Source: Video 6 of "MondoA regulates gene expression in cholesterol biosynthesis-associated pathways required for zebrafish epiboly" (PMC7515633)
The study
The authors use morpholinos and a mutant to reduce or remove the transcription factor MondoA in zebrafish embryos, and test what this does to early development, including epiboly, the spreading of the blastoderm over the yolk cell.

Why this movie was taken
It is the control for a matching movie of a mondoa knockdown embryo. The embryo was injected with mondoa-mis, a 5-base mismatch control morpholino. It carries Tg(h2afva:h2afva-GFP), which labels cell nuclei (grey). Single panel: the blastoderm edge, lateral view, animal pole on top, filmed by light sheet microscopy (DSLM) at 26°C, 1 min between frames. Printed clocks run from 6.57 to 8.74 h at 26°C (5.48 to 7.29 hpf). The coloured line is the path of one cell, found by automated nucleus tracking (red early, yellow late). Scale bar 20 µm. Part of the printed caption seems copied from the knockdown movie; the file name and caption title indicate the control.

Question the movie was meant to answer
How does an individual cell at the blastoderm edge move over time in a control embryo?

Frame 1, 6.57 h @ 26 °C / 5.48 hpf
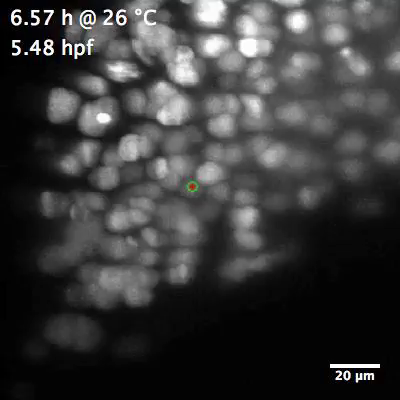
The blastoderm of this control embryo is a multilayered cap of cells partway through spreading over the yolk cell. By its stage-corrected age, 5.48 hpf, it should be near 50% epiboly, when gastrulation begins. From other work, the cap has a thin outer enveloping layer over loosely packed deep cells, and both sit on the yolk syncytial layer. Deep cells thin the cap by intercalating radially, using E-cadherin adhesion, while yolk microtubules and an actomyosin band in the syncytial layer help draw the margin vegetally. Nodal signalling at the margin then makes mesendoderm cells turn inward. The mismatch morpholino should leave MondoA active, so this embryo gives the normal cell path against which the knockdown is judged.

H2A-GFP shows nuclei crowded and overlapping in depth, as expected of a blastoderm still several cells thick. They end at an oblique margin, beyond which the yolk is almost free of signal. Blurred, larger nuclear patches beyond the densest cells may be yolk syncytial nuclei. One small, intense body over a rounder nucleus is probably condensed chromatin, either mitotic or dying. The tracked cell lies among the deep nuclei, a few cell diameters from the edge; with no path yet, its direction is unknown.

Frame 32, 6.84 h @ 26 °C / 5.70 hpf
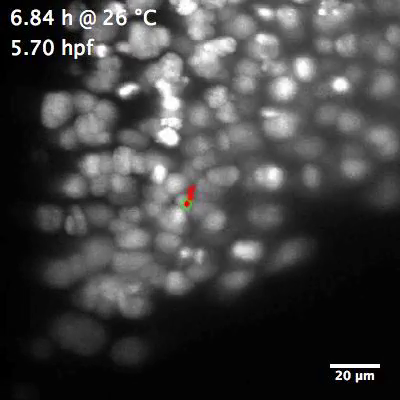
The tracked deep cell moves toward the vegetal margin in this interval, as expected during epiboly. It covers about 7 µm in 16 min (roughly 0.4 µm/min), with most of the descent in the first 10 min or so, then nearly stalls. Its neighbours change as it goes, so it is probably slipping between cells as well as riding with the sheet. The margin itself advances only a few micrometres. The pause could be crowding or, as is known near 50% epiboly, the slowdown before internalization; one track cannot separate these.

The blastoderm is also still proliferating. On the animal side of the tracked cell, H2A-GFP chromatin condenses, then splits into two compact masses about 5 to 9 min later. Near the margin a thin bright plate gives way to paired bodies, probably another division. A small bright nucleus beside the track stays compact throughout, so it may be dying rather than dividing. The intense body noted earlier has left its rounded nucleus, so it probably only overlapped it in depth.

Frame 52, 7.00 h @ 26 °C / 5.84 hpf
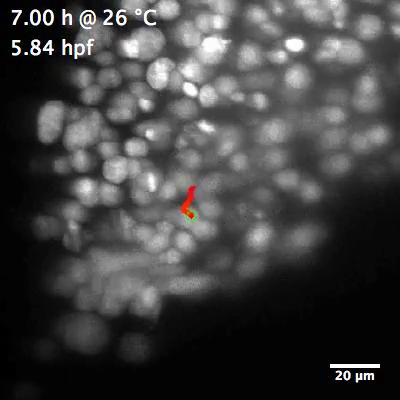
The tracked deep cell resumes its vegetal movement, so the earlier pause was temporary and not a lasting stop. It barely moves for about 6 min, then bends toward the yolk and covers roughly 5 µm in about 4 min. This start-stop motion suggests that crowding held it until neighbours rearranged, though the track cannot show the cause.

Several nuclei near the oblique edge shift a few micrometres back toward the animal side, opposite to the tracked cell. That could be early internalization or rearrangement along the margin; depth is needed to decide. The large blurred nuclei beyond the deep cells hardly move, which argues against whole-embryo drift and fits a yolk syncytial identity.

Animal to the track, a cluster of divisions finishes: condensed plates separate, one softens into a mottled mass, and rounder, more evenly labelled nuclei then occupy the area. A compact bright body still lies beside the track, so cell death remains possible, but overlap with dividing neighbours makes its identity uncertain.

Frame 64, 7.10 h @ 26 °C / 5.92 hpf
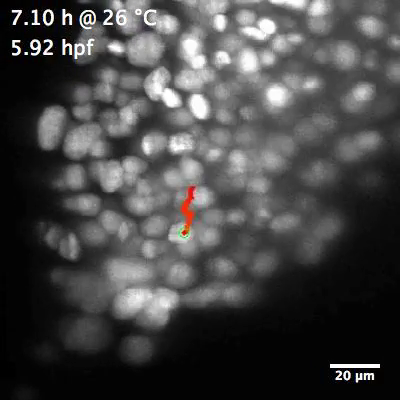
The tracked deep cell now migrates vegetally without a clear stop, covering about 7 µm in 6 min (roughly 1.2 µm/min). This is about three times its average over the first 16 min. It starts slowly and is fastest in the last few minutes, so the earlier hold-ups look like local delays rather than the onset of internalization. Large nuclei on the outer surface, probably of the enveloping layer, descend about 2–4 µm, and the nuclei between them and the tracked cell descend about 5 µm. Most of its advance is therefore shared with the spreading tissue; slipping between neighbours may add the remaining 2 µm or so. The presumed yolk syncytial nuclei beyond the margin stay nearly still.

At the margin, lobed nuclei become sharp and bright, either because they moved into the imaged plane or because their chromatin is condensing.

Proliferation continues. Animal to the track, one nucleus condenses into a dense oval, and another goes from fragmented to compact, then mottled chromatin, probably in mitosis. The compact body beside the track fades, which makes persistent dying chromatin less likely, though it may have left focus.

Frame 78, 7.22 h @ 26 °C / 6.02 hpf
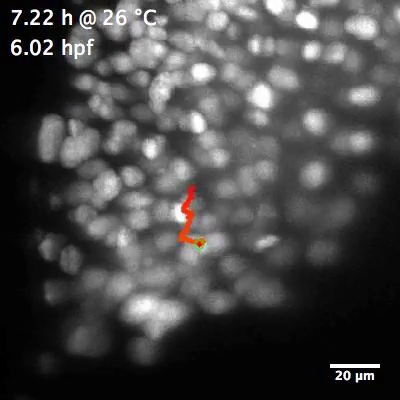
The tracked cell keeps descending with its neighbours, and its path then turns sharply sideways, more likely because the tracker slid between two nuclei than because the cell divided. The nucleus descends only about 3 µm in the first 4 min while its H2A-GFP signal brightens without shrinking. The path then jumps about 7 µm sideways in roughly 2 min, ending between two rounded nuclei about 12 µm apart. Neither forms a plate, and the second seems to be present, fainter, before the jump. So sudden a step is weak evidence for directed migration or convergence.

Large surface nuclei advance about 4 µm, close to the tracked cell's net vegetal gain, so sheet movement could account for much of it. The presumed yolk syncytial nuclei, nearly still before, now shift about 1–4 µm, so some whole-embryo drift cannot be excluded.

Animal to the track, the mottled nucleus noted earlier proves mitotic: its chromatin compacts, then splits into two masses that separate from about 7 to 11 µm. A bright bar nearer the margin is probably another metaphase plate.

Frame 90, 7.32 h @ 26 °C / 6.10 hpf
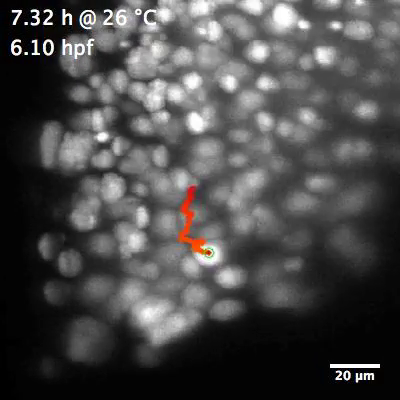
The tracked cell continues to be carried toward the margin, with no sign that it divides. Its path first doubles back about 3 µm sideways, then moves about 7 µm the other way, ending about 3 µm nearer the yolk. Deep neighbours descend a similar 3–5 µm, so this stretch fits shared tissue movement. Several nuclei along the outer border stay nearly still, arguing against whole-embryo drift.

The nucleus under the path becomes brighter at the end, but it stays rounded and does not shrink as condensing chromatin should. The path settles onto it after lying between two neighbouring nuclei, so a tracking switch or better focus explains the H2A-GFP rise more simply than entry into mitosis. This leaves the identity of the followed cell less certain from here.

Other cells continue to cycle. Animal to the track, one condensed nucleus softens and becomes mottled, while toward the outer surface a compact bright pair appears, probably separating chromatids. Another compact nucleus does not separate, so metaphase or death remains possible.

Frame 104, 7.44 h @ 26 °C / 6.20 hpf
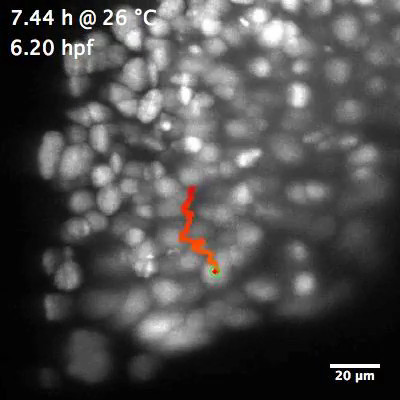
The tracked cell moves vegetally again, by about 7–8 µm, but much of this is probably shared movement. It barely moves for 2–3 min, descends about 6 µm over the next 4–5 min, then pauses. The margin, large surface nuclei and presumed yolk syncytial nuclei shift about 4–7 µm the same way with similar timing. A coordinated epibolic advance of all layers could do this, but drift of the embryo in the light sheet fits as well, leaving only 1–3 µm as the cell's own motion. Nothing suggests internalization of this cell yet.

Its H2A-GFP signal fades within 2–3 min to an even, rounded nucleus, with no separating chromatin visible, so the preceding brightening did not lead to a visible division. A passing change of focus or a tracking switch could explain it.

Other cells do divide: toward the yolk-facing interior, one compact nucleus brightens, then gives way to two side-by-side nuclei about 7 µm apart, probably daughters. Nearer the track, an oblique bright bar probably marks a new metaphase plate.

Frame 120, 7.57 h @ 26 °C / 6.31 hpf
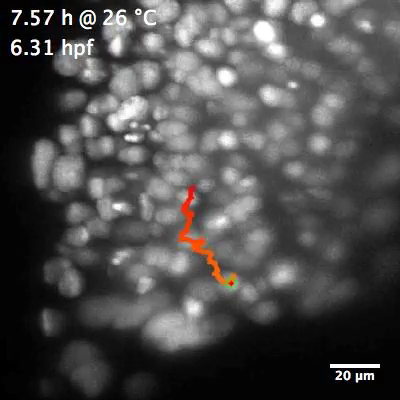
The tracked deep cell continues vegetally, but its path turns away from the outer surface. It barely moves for about 2 min, descends roughly 4 µm, then drifts sideways and briefly doubles back. It ends about 5 µm nearer the yolk and 6–7 µm farther from the surface. Large surface nuclei also descend 3–5 µm, so the vegetal part is probably shared movement. They shift about 3 µm the opposite way sideways, so the turn is unlikely to be simple drift. The deepest nuclei, facing the yolk, meanwhile move about 4–7 µm toward the animal pole. Blastoderm layers are thus already sliding past each other, as expected once mesendoderm internalizes. Rearrangement, a veer along the margin or early inward movement could explain the tracked cell's turn; its own internalization is not yet evident.

Animal to the track, a compact bright body breaks into several small, unequal pieces that move about 13 µm toward the surface. This fits apoptotic chromatin fragmentation better than orderly chromatid separation. In other zebrafish work, enveloping-layer cells engulf such debris (PMC13522565), but no uptake is visible. The large mottled nucleus beside it brightens slightly. The suspected oblique metaphase plate fades without visibly separating, so its division remains unconfirmed.

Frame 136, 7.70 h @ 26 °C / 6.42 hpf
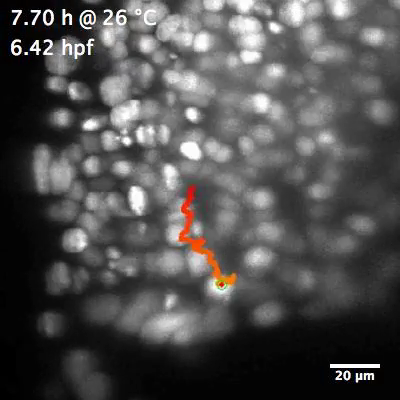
The tracked deep cell stops advancing toward the yolk, and its inward turn does not persist. Its nucleus backs up 2–3 µm toward the animal side, holds for a few minutes, then regains the lost ground while shifting about 4 µm back toward the outer surface. Local jostling fits better than the early internalization I considered, although movement in depth is not visible. Its H2A-GFP signal becomes brighter and rounder late on, from better focus, early chromatin condensation or a tracking switch.

The layers around it move differently, so drift alone does not explain the path. Surface nuclei descend about 1–5 µm and the deepest nuclei move up to 7 µm toward the animal pole. The presumed yolk syncytial nuclei also split into two behaviours: those under the margin barely move, while the large, dim ones beyond it advance about 4 µm vegetally.

Nearby divisions cluster. Animal to the track, several compact bright plates appear within minutes, and two adjacent nuclei later lie where a pair had been, probably daughters. An elongated nucleus beside the track's start condenses but does not separate. The large mottled nucleus shows no clear progress toward division. Beside it the small fragments persist without re-forming a nucleus, supporting apoptosis.

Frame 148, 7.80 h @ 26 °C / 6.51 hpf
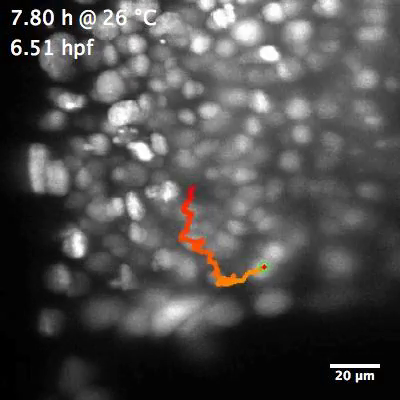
The tracked deep cell has probably begun internalizing. Its path turns away from the outer surface and toward the animal pole, covering about 17 µm inward and 7 µm animalward in 6 min. At about 3 µm/min, this is its fastest sustained run, made in successive small steps. Local jostling, which I favoured last time, now looks less likely. In other zebrafish work, Nodal-specified mesendoderm internalizes beneath the ectoderm and migrates toward the animal pole (PMC5679751). Deep neighbours move animalward too, by about 4–11 µm, most at the yolk-facing side, and presumed yolk syncytial nuclei under the margin shift 4–5 µm that way. Large surface nuclei barely move, and the large dim nuclei beyond the margin advance vegetally by about 5 µm. Such opposed motion cannot be whole-embryo drift. The nucleus dims as it goes and comes to overlap a second bright nucleus at the end, from greater depth or a late tracking error, so its identity there is less certain.

Animal to the track, a mottled nucleus condenses into a bright bar within about 2 min, probably a metaphase plate, and has not separated. Beside the track's start, a condensed nucleus becomes irregular and lumpy, either in mitosis or fragmenting. The small fragments now ring a faint rounded body, consistent with apoptotic debris.

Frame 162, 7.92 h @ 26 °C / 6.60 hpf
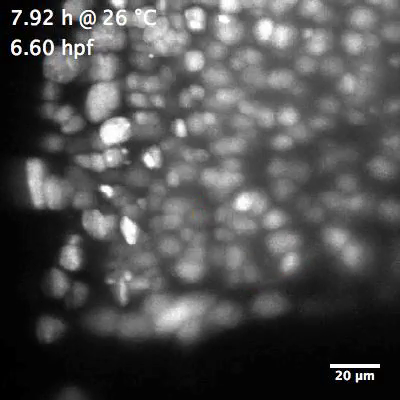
The tracked cell keeps moving deeper and back toward the animal pole, strengthening the case for internalization. It gains about 10 µm inward and 3–4 µm animalward in 6 min, slower than its previous run and nearly halting at the end. Over the same interval, large surface nuclei descend about 5–6 µm, while nuclei closest to the yolk climb about 6–10 µm, so the tracked cell joins a whole layer moving against the cover. This counterflow is not drift; it fits internalized mesendoderm moving beneath a cover that continues epiboly. One animalward step brings the track onto a brighter neighbouring nucleus, so a tracking switch remains possible. The path is missing from the last frame, leaving the cell's final position unconfirmed.

The presumed yolk syncytial nuclei under the margin hardly move, but the large dim ones beyond it run about 15 µm vegetally and almost leave view. Part of the syncytium therefore advances ahead of the blastoderm.

Animal to the track's start, the suspected metaphase plate proves mitotic: it lengthens, then splits within about 2 min into compact masses roughly 9 µm apart, as expected of anaphase. The adjacent small fragments still cluster around a rounded nucleus, consistent with apoptotic debris, perhaps held by a neighbour, though uptake is not visible.

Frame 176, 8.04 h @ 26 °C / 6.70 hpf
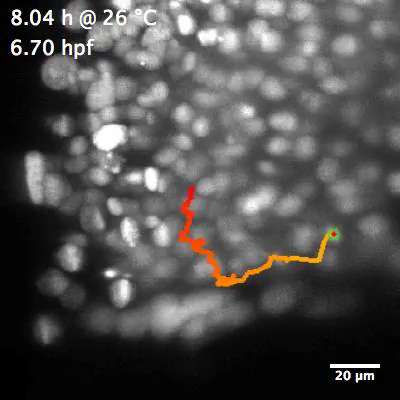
The tracked cell appears to continue inward beneath the blastoderm and then turns animalward with the deep layer. The path, absent for about 4 min, returns roughly 12 µm deeper along an almost straight segment, then turns about 11 µm animalward in about 2 min. Large surface nuclei and the presumed yolk syncytial nuclei still in view move little, so drift does not explain this. Neighbouring deep nuclei climb about 4–14 µm over the interval, close to the track's net animalward gain of 10 µm, as expected of internalized mesendoderm. But so abrupt a step, ending close to where a nucleus already lay at the start of the interval, suggests that the tracker switched cells; the layer's movement is better supported than this cell's.

Between the track's start and the outer surface, a condensed nucleus becomes lumpy, stretches, then settles into a compact bright plate beside a fainter elongated mass; it may be in mitosis, though orderly separation is not visible. Closer to the track, the long-condensed elongated nucleus stays bright and compact, dimming only in the last minute and without splitting, which is long for an ordinary metaphase. The small fragments stay clustered on one rounded body, as expected of apoptotic debris.

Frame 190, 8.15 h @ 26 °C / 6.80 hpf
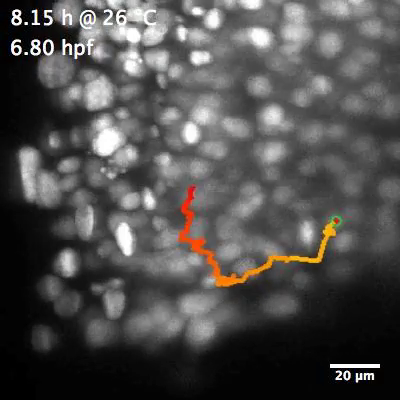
The tracked cell nets only about 5 µm toward the animal pole, but this matches its layer, so internalization remains the better reading. Its path drifts about 4 µm back toward the outer surface over several minutes, then reverses late, ending roughly 5 µm nearer the animal pole. The outward drift coincides with brightening of a neighbouring nucleus on that side, so the tracker may have been pulled between two overlapping nuclei. Deep nuclei around it climb about 4–8 µm, while most nuclei nearer the surface and margin descend 2–7 µm, so epiboly continues above a layer moving the other way. The presumed yolk syncytial nuclei separate into distinct ovals, more likely from a change of focal depth than from division.

Between the track's start and the surface, the compact plate and its fainter neighbour descend together about 8 µm. They stay 7 µm apart and unequal in brightness for most of the interval, so they are not clearly daughters. Farther animalward, a compact body lengthens and gains two bright ends, probably early anaphase. The small fragments spread apart as the rounded body beneath them fades, leaving it uncertain whether a neighbour holds this probable apoptotic debris.

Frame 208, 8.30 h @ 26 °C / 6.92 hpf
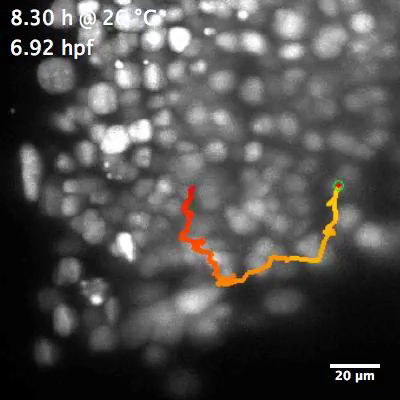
The tracked deep cell now appears to migrate toward the animal pole together with the nuclei around it, which supports internalization well. Its path gains about 14 µm in 9 min with little inward change: roughly 8 µm across a tracking gap, a stall of about 3 min, then a late 5–6 µm step. Deep nuclei beside it climb about 9–15 µm, roughly 1–1.6 µm/min, while outer nuclei and the leading margin mostly descend about 4–8 µm. Opposing layers fit internalized mesendoderm moving beneath a cover still in epiboly. The gap and the dim nucleus at the path's end leave a tracking switch possible, but the deep layer's movement does not depend on this one path.

Cells still divide: animal to the track's start, a compact nucleus gives way to an elongated mass, then two separate nuclei, probably daughters. Near the margin, bright pieces over a rounded nucleus become a cluster of unequal granules, suggesting a second apoptotic cell, although overlap in depth is possible. The earlier fragments again lie against a faint rounded body, supporting debris staying with a cell, but not proving uptake.

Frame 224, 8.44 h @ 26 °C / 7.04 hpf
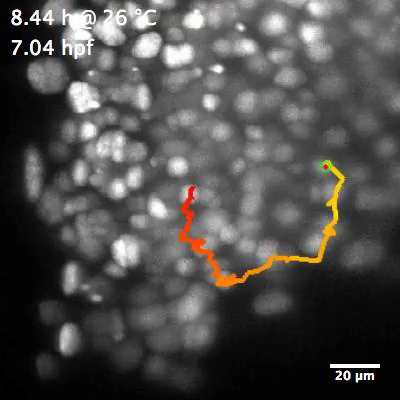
The tracked cell moves further toward the animal pole, then pauses, while the deep layer around it keeps climbing. It gains about 7 µm animalward, mostly in the first 3–4 min, while also swinging about 5 µm back toward the outer surface, then only jitters. One presumed yolk syncytial nucleus shifts 2–4 µm outward too, so that sideways part may be shared movement. The animalward part is shared with deep neighbours, which climb about 6–13 µm, and opposed to the outer and leading marginal nuclei, which descend about 5–8 µm. Internalized mesendoderm moving under an advancing cover fits this counterflow. With the nucleus still dim and the turn abrupt, a tracking switch remains possible.

Near the outer surface, a rounded nucleus moves steadily outward about 8 µm, then becomes brighter and coarsely lumpy, probably condensing for mitosis. A compact bright body farther animalward becomes two-lobed at the end, possibly early anaphase. Animal to the track's start, the large nucleus that had been mottled and then very bright dims back to mottled chromatin without splitting. It stayed about 12 µm across and bright for tens of minutes, so ordinary mitotic exit is unlikely; a lasting chromatin change or movement in depth fits better. Both groups of probable apoptotic fragments thin out; clearance and loss of focus cannot be separated.

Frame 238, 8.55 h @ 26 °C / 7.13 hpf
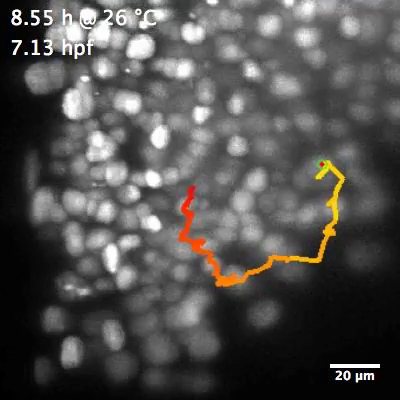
The tracked path stops gaining ground toward the animal pole and falls behind the deep layer it had been moving with. It retreats about 6 µm, vegetally and toward the outer surface, over roughly 4 min, then largely reverses, ending only about 2 µm from where it started. Most deep neighbours still climb about 3–9 µm, so internalized cells have not stopped; alternation between dim overlapping nuclei, or jostling of this one cell, could explain the mismatch. Marginal nuclei meanwhile descend 3–5 µm, so epiboly continues; one presumed yolk syncytial nucleus also shifts about 5 µm vegetally and outward, so some movement may be shared.

Near the margin, small bright pieces give way to two parallel bars resembling separating chromatids. They then fade into irregular bright spots over a rounded body, so mitosis and apoptotic debris remain hard to distinguish. The two-lobed body animal to the track's start separates slowly into unequal nuclei about 6 µm apart, which weakens my anaphase reading. Closer to the margin, a rounded nucleus narrows into a bright, elongated one, possibly entering metaphase. The lumpy nucleus near the surface remains bright without splitting.

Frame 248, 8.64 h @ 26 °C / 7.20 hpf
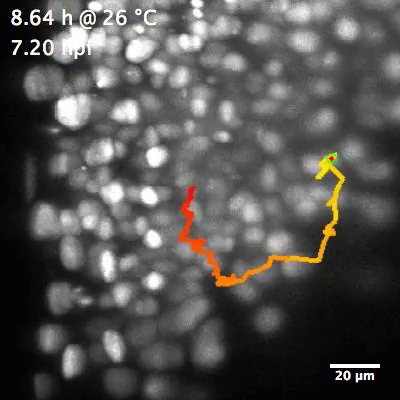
The tracked cell turns deeper again and resumes a small animalward gain, opposite to the descending cover, which modestly supports internalization. Its path holds for about 2 min, runs roughly 6 µm inward, then slips back, netting 4 µm inward and 2–3 µm animalward. Most deep neighbours climb about 2–5 µm, so the track again moves with its layer. Nuclei between the track's start and the outer surface meanwhile descend about 5–7 µm, and leading surface nuclei about 6–7 µm, while some deeper marginal nuclei advance only about 3 µm. The outer cover thus advances together here, ahead of the cells beneath it. The dim nucleus still leaves the track's identity uncertain.

Near the margin, the bright spots now lie in a small cluster beside an evenly labelled, rounded nucleus. That favours apoptotic debris next to an intact cell over the mitosis I considered earlier. Animal to this cluster, the suspected metaphase nucleus stays narrow and bright without splitting. Between the track's start and the surface, another nucleus grows brighter and more compact over several minutes, possibly condensing for mitosis, while the lumpy surface nucleus still has not divided.

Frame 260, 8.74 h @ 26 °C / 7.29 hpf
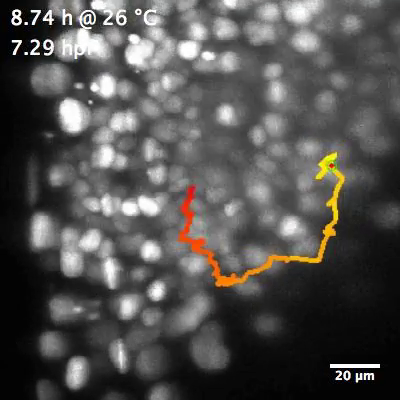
The tracked path stalls at the end of the recording, holding for most of the interval and then slipping about 3 µm vegetally, but the deep layer does not stall: most nuclei around it still climb about 5–9 µm toward the animal pole. The path has therefore probably lost its cell, or this cell lags its neighbours. Outer and marginal nuclei descend about 2–7 µm, so the two layers still move in opposite directions, while most presumed yolk syncytial nuclei in view move 2 µm or less. Over the movie, the path descends nearly 40 µm vegetally, turns nearly 50 µm inward from its lowest point, then climbs nearly 50 µm animalward. That hooked route fits a mesendoderm cell internalizing at the margin and migrating beneath the epibolic cover, though gaps, abrupt steps and dim nuclei mean it may join more than one cell.

Between the track's start and the surface, two neighbouring condensed nuclei split within about 2–3 min into paired bars or lobes, probably anaphase, ending as a row of compact bodies. Near the margin, a nucleus sharpens into a thin, unsplit bar, probably a metaphase plate. The lumpy surface nucleus still has not divided.

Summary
The blastoderm of this control embryo spreads over the yolk while cells beneath it move the opposite way, toward the animal pole. From other work, radial intercalation (PMC3744077) and pulling by the yolk syncytial layer drive epiboly, and mesendoderm specified by Nodal internalizes and migrates animalward (PMC5679751). From 6.57 to about 7.57 h, the tracked deep cell descended toward the margin in a start-stop way, nearly 40 µm, much of it shared with its neighbours. At about 7.70 h it stalled, then turned away from the outer surface, moving about 45 µm inward by 8.04 h, partly across a tracking gap. It then climbed toward the animal pole until about 8.44 h and mostly jittered to 8.74 h. From about 7.5 h, clearly by 7.80 h, the deepest nuclei as a group climbed at up to 1–1.5 µm/min while outer nuclei descended at roughly 0.7 µm/min. This counterflow, seen in many nuclei, fits mesendoderm migrating beneath an epibolic cover and cannot be whole-embryo drift. H2A-GFP chromatin showed divisions throughout, including paired anaphase-like figures near the end, and probable apoptotic fragments from about 7.5 h.

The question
The tracked control cell follows a hooked route: toward the margin, inward, then back toward the animal pole, as expected of an internalizing mesendoderm cell. The descent (6.57 to 7.57 h) and the stepwise turn (7.70 to 7.92 h) are the best evidence from the path itself. The return is weaker for this one cell: the path was lost and resumed before 8.04 h and again before 8.30 h, with abrupt steps and dim nuclei, so it may join more than one cell. It is supported by the neighbouring deep nuclei, which climbed similarly until 8.44 h and mostly kept climbing when the path stalled. Cell fate is unmarked and movement is seen in one projection. The matching knockdown movie shows a similarly hooked path, at a later time (9.01 to 11.51 h), so the hook alone does not separate the two conditions; one cell from each cannot show what is typical.

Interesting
1. Presumed yolk syncytial nuclei behaved in two ways. The large, dim ones beyond the margin ran vegetally from about 7.2 h, at roughly 1 µm/min from 7.6 h, and left view by about 8.0 h, while those under the margin moved little and cover nuclei passed several of them by 8.74 h. In other control embryos these nuclei move vegetally with the margin (PMC2783034), so the inner ones may be uncoupled from the cover. Fairly sure of the motion, less of their identity; label yolk syncytial nuclei separately and track both groups.

2. Compact fragments appeared at about 7.5 h and often lay against a rounded nucleus until about 8.30 h; a similar cluster formed near the margin. Neighbours may hold or engulf apoptotic debris, as the surface epithelium does in other work (PMC13522565). Apoptosis is probable, uptake unproven; combine a caspase reporter with a membrane marker.

3. Mitotic figures clustered near the outer surface, with two neighbours splitting within minutes near the end, while the tracked cell showed no confirmed division in about 130 min. Internalizing cells might delay division. This is speculative, because deep nuclei are dim and the track uncertain; follow many internalizing and non-internalizing cells with a cell-cycle reporter.

